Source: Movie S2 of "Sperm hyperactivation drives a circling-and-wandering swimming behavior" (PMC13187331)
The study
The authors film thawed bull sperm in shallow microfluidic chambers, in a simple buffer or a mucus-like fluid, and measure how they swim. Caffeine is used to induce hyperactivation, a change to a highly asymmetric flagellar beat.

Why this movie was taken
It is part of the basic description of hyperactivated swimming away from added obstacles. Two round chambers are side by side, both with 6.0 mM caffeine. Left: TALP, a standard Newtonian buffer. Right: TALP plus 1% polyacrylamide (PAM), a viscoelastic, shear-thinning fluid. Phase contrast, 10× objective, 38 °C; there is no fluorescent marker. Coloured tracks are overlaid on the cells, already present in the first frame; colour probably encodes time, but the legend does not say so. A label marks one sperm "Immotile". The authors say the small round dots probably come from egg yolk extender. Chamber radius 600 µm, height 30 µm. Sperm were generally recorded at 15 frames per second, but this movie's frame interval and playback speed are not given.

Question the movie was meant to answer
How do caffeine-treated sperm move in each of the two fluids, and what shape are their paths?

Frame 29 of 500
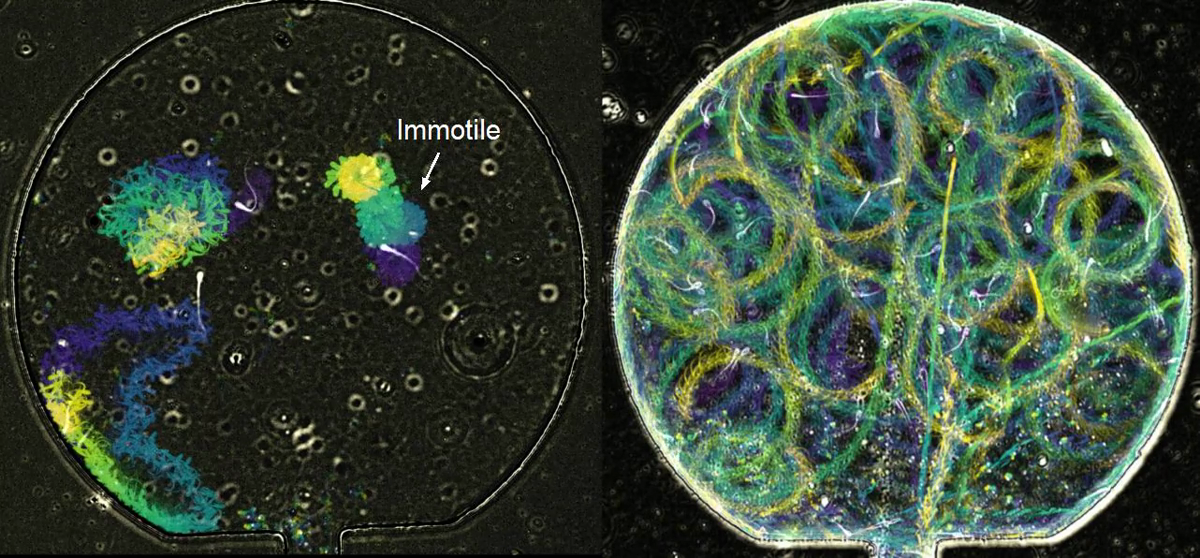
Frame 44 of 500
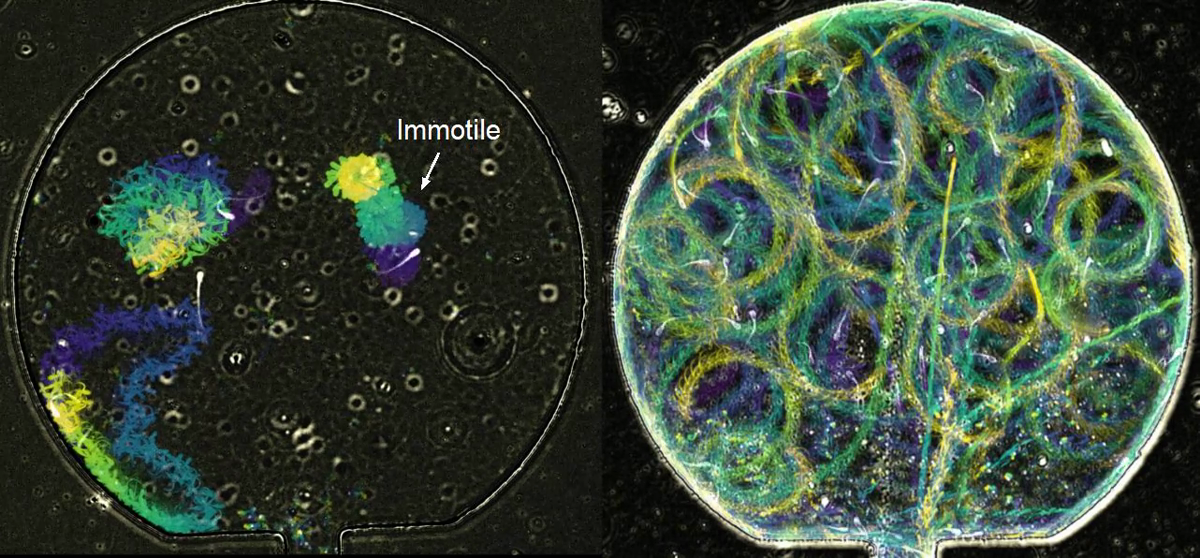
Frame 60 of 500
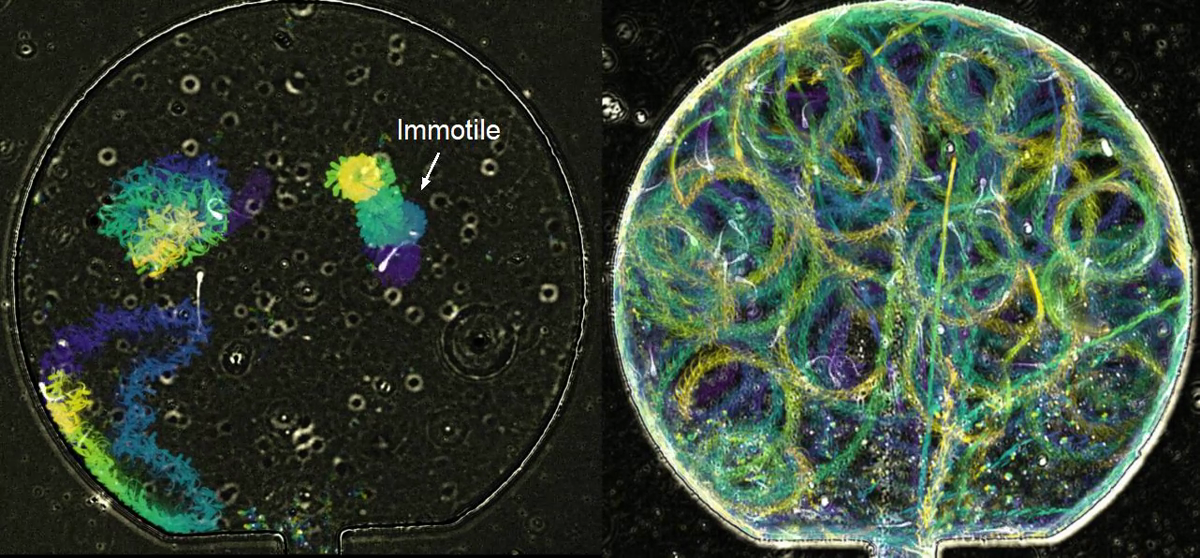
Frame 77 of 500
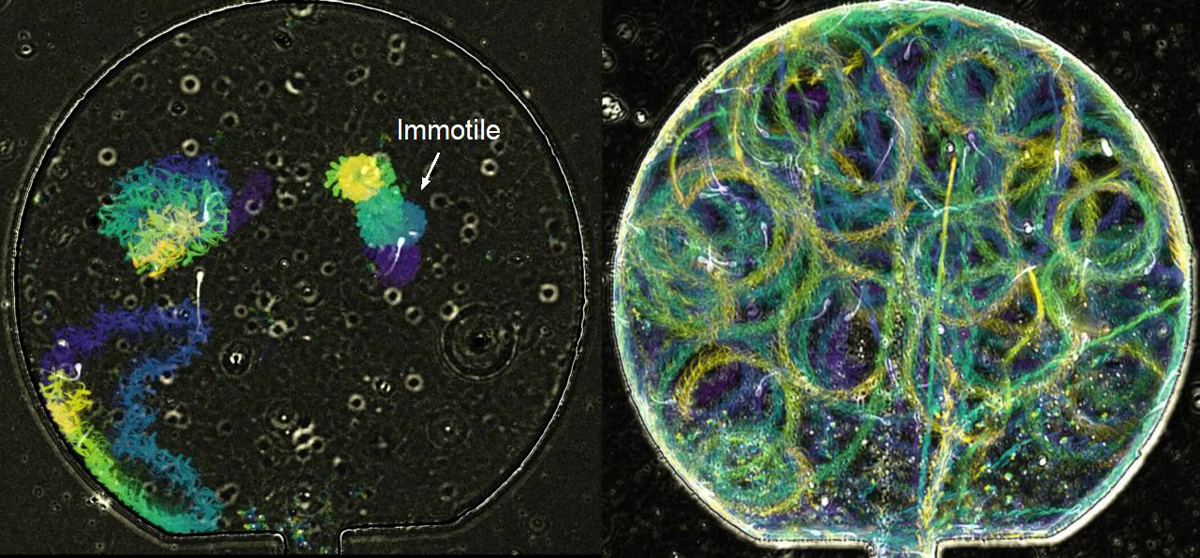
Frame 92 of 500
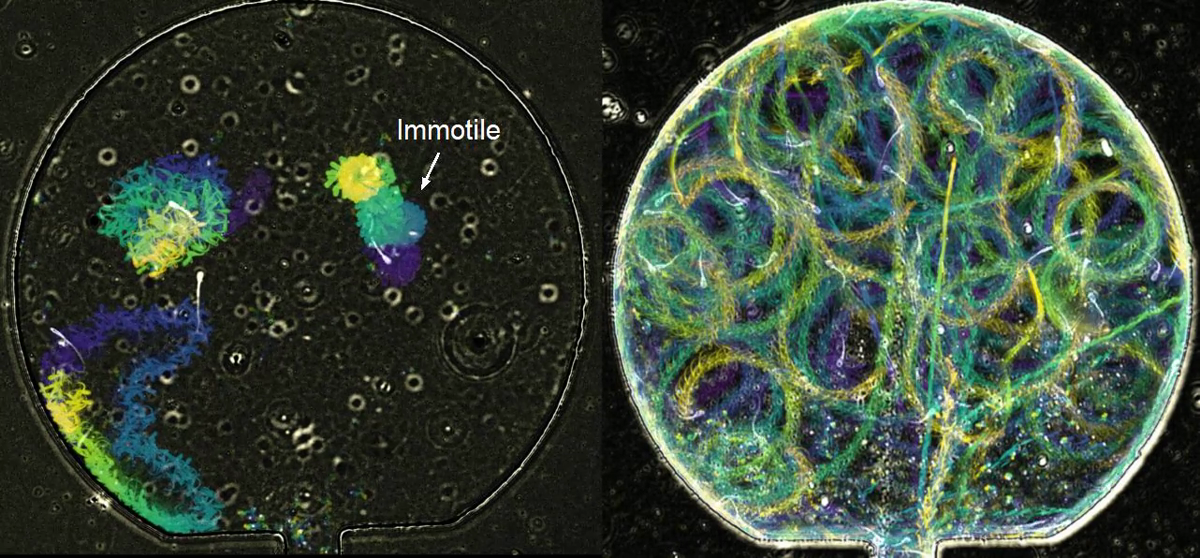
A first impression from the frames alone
A head-joined pair becomes a travelling multi-sperm group that recruits and releases cells. Seen: two sperm with heads together travel more slowly than single cells, have at least three heads at one spot by about frame 201, bend their joint course counterclockwise, briefly form a star with newcomers, then lose members. Established from other work: clusters of bull sperm in viscoelastic fluid were described as aligned but not physically bound. Inference: a head-joined, radiating group suggests weak head adhesion, and partly opposed thrust could explain its slowness. Keeping the usual turning sense suggests the members' biases add instead of cancelling.

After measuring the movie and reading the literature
Two sperm stuck together by their heads
In the mucus-like fluid, one pair of bull sperm that appear joined at the head swim together for over 300 frames at about half the speed of fast single sperm, still curving the usual way, while other sperm meet them briefly and move on.

What could not be tested comes first. The film cannot resolve a bond between heads or the beat of the tails, and no other movie shows a comparable crowded chamber. What follows concerns one pair.

Two bull sperm in the PAM + caffeine chamber appear joined at the head. After the coloured overlay is subtracted, two tails meet at one compound head from about frame 27, at the left wall, to about frame 355, at the top wall. Time-shifted independent tracks, slow ones included, stay within 8-10 pixels for at most 35-37 frames, and within 14 pixels for at most 80. Chance overlap is therefore very unlikely.

The pair covers 0.94-1.55 pixels per frame, against 2.57 for fast singles. This is not exceptional: 15 of 48 other moving track pieces are slower than 1.25. It bends counterclockwise, as 43 of 48 pieces do. When nearly alone, its turning falls roughly in step with its speed, so its radius stays near that of fast singles. That fits two same-handed swimmers whose biases do not cancel, but a weak or damaged member would explain the slowness equally well.

The first reader's "recruits and releases" is too strong. A third cell swims alongside, touches the pair at about 173-221 and parts by about 233; it was slow before and after. A fourth crosses at about 165-193, making the brief star, and two more cross at about 269-281. None of these four newcomers stayed; the core pair survived all three encounters. A nearby five-cell star dissolved. While others were near, the pair turned less, which resembles published unattached clusters that are slower and less curved.

The likeliest account is head-to-head agglutination. An unbound pair, or a single two-headed or two-tailed cell, is not excluded, since neither joining nor separation was seen.

The source paper does not describe it in the text searched, in Figs 1-5, or in the Supplementary Information text, Fig. S3 and Fig. S11. The authors dilute further in other runs to limit cell-cell interaction. Elsewhere it is familiar. The nearest paper describes thawed bull sperm adhering by their heads, mostly in pairs, and finds pairs faster than singles in methyl cellulose. Bovine agglutination needs no special inducer, and egg yolk, present here, is a named one. PAM gathers bull sperm into unbound clusters. What remains new is a single slow pair in PAM with caffeine whose turning could be followed.

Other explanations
1. Unbound viscoelastic dynamic cluster (PMC5466690): 0.12 for the core pair; likely for C alongside. For: same PAM, clustered cells are slower. Against: tails diverge while heads stay at one point for about 330 frames; that paper describes aligned cells that come and go.
2. One abnormal two-headed or two-tailed sperm: 0.12. For: never separates in view; at some frames looks like one head with two tails. Against: two lobes at 81-105 and extra brightness, neither decisive.
3. Chance overlap at different depths: about 0.01. Longest shifted stay 35-37 frames within 8-10 px, 80 within 14 px; no focus stack exists.
4. Overlay or compression artefact: under 0.01; the motion is continuous after subtraction.
For the slowness alone: intrinsically slow or damaged member(s), about 0.5, since 15 of 48 other track pieces are slower than 1.25 px/frame; opposed thrust is about equally likely.

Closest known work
Nearest: PMC9591104 (opened): thawed bull sperm adhere by their heads; over 80% of bundles are pairs; pairs are slower than singles in plain medium but faster in 0.2-0.6% methyl cellulose. Same: head-joined bull pairs. Left as new: one pair in 1% PAM with caffeine, slower than fast singles there, with its turning followed.
PMC7463926 (opened): bovine head-to-head agglutination, about 20% after 1 h, mostly pairs, no inducer needed. No path analysis in the passages read.
PMC5466690 (opened): in 1% PAM bull sperm form aligned, unbound clusters slower than singles. Differs: unbound.
PMC9535079 (opened): clusters of 2-4 unattached bull sperm are slower and less curved. Resembles the pair's straighter path at 121-229.
PMC4123693 (opened): head-to-head Peromyscus groups slow when cells oppose each other. Other species, larger groups.
PMC10164193 (opened): human sperm attach near the head in viscous medium and swim faster. Opposite effect.

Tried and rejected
Census of pair lifetimes: tracks fragment too much (2926 pieces, 76 of at least 40 frames). Capture slowing the newcomer: rejected, C is slow before and after. 'Most contacts do not stick': withdrawn as a general claim, contacts were not counted; only 0 of 4 newcomers here, and one nearby star that dissolved. First null used fast tracks only and gave 10-17 frames; including slow tracks lengthens it to 35-37 (80 within 14 px). TALP half as control: too few cells. Real-time contact durations in the automatic tracks are near zero (2 contacts, at most 1 frame) because the tracker loses cells that touch, so they were not used.

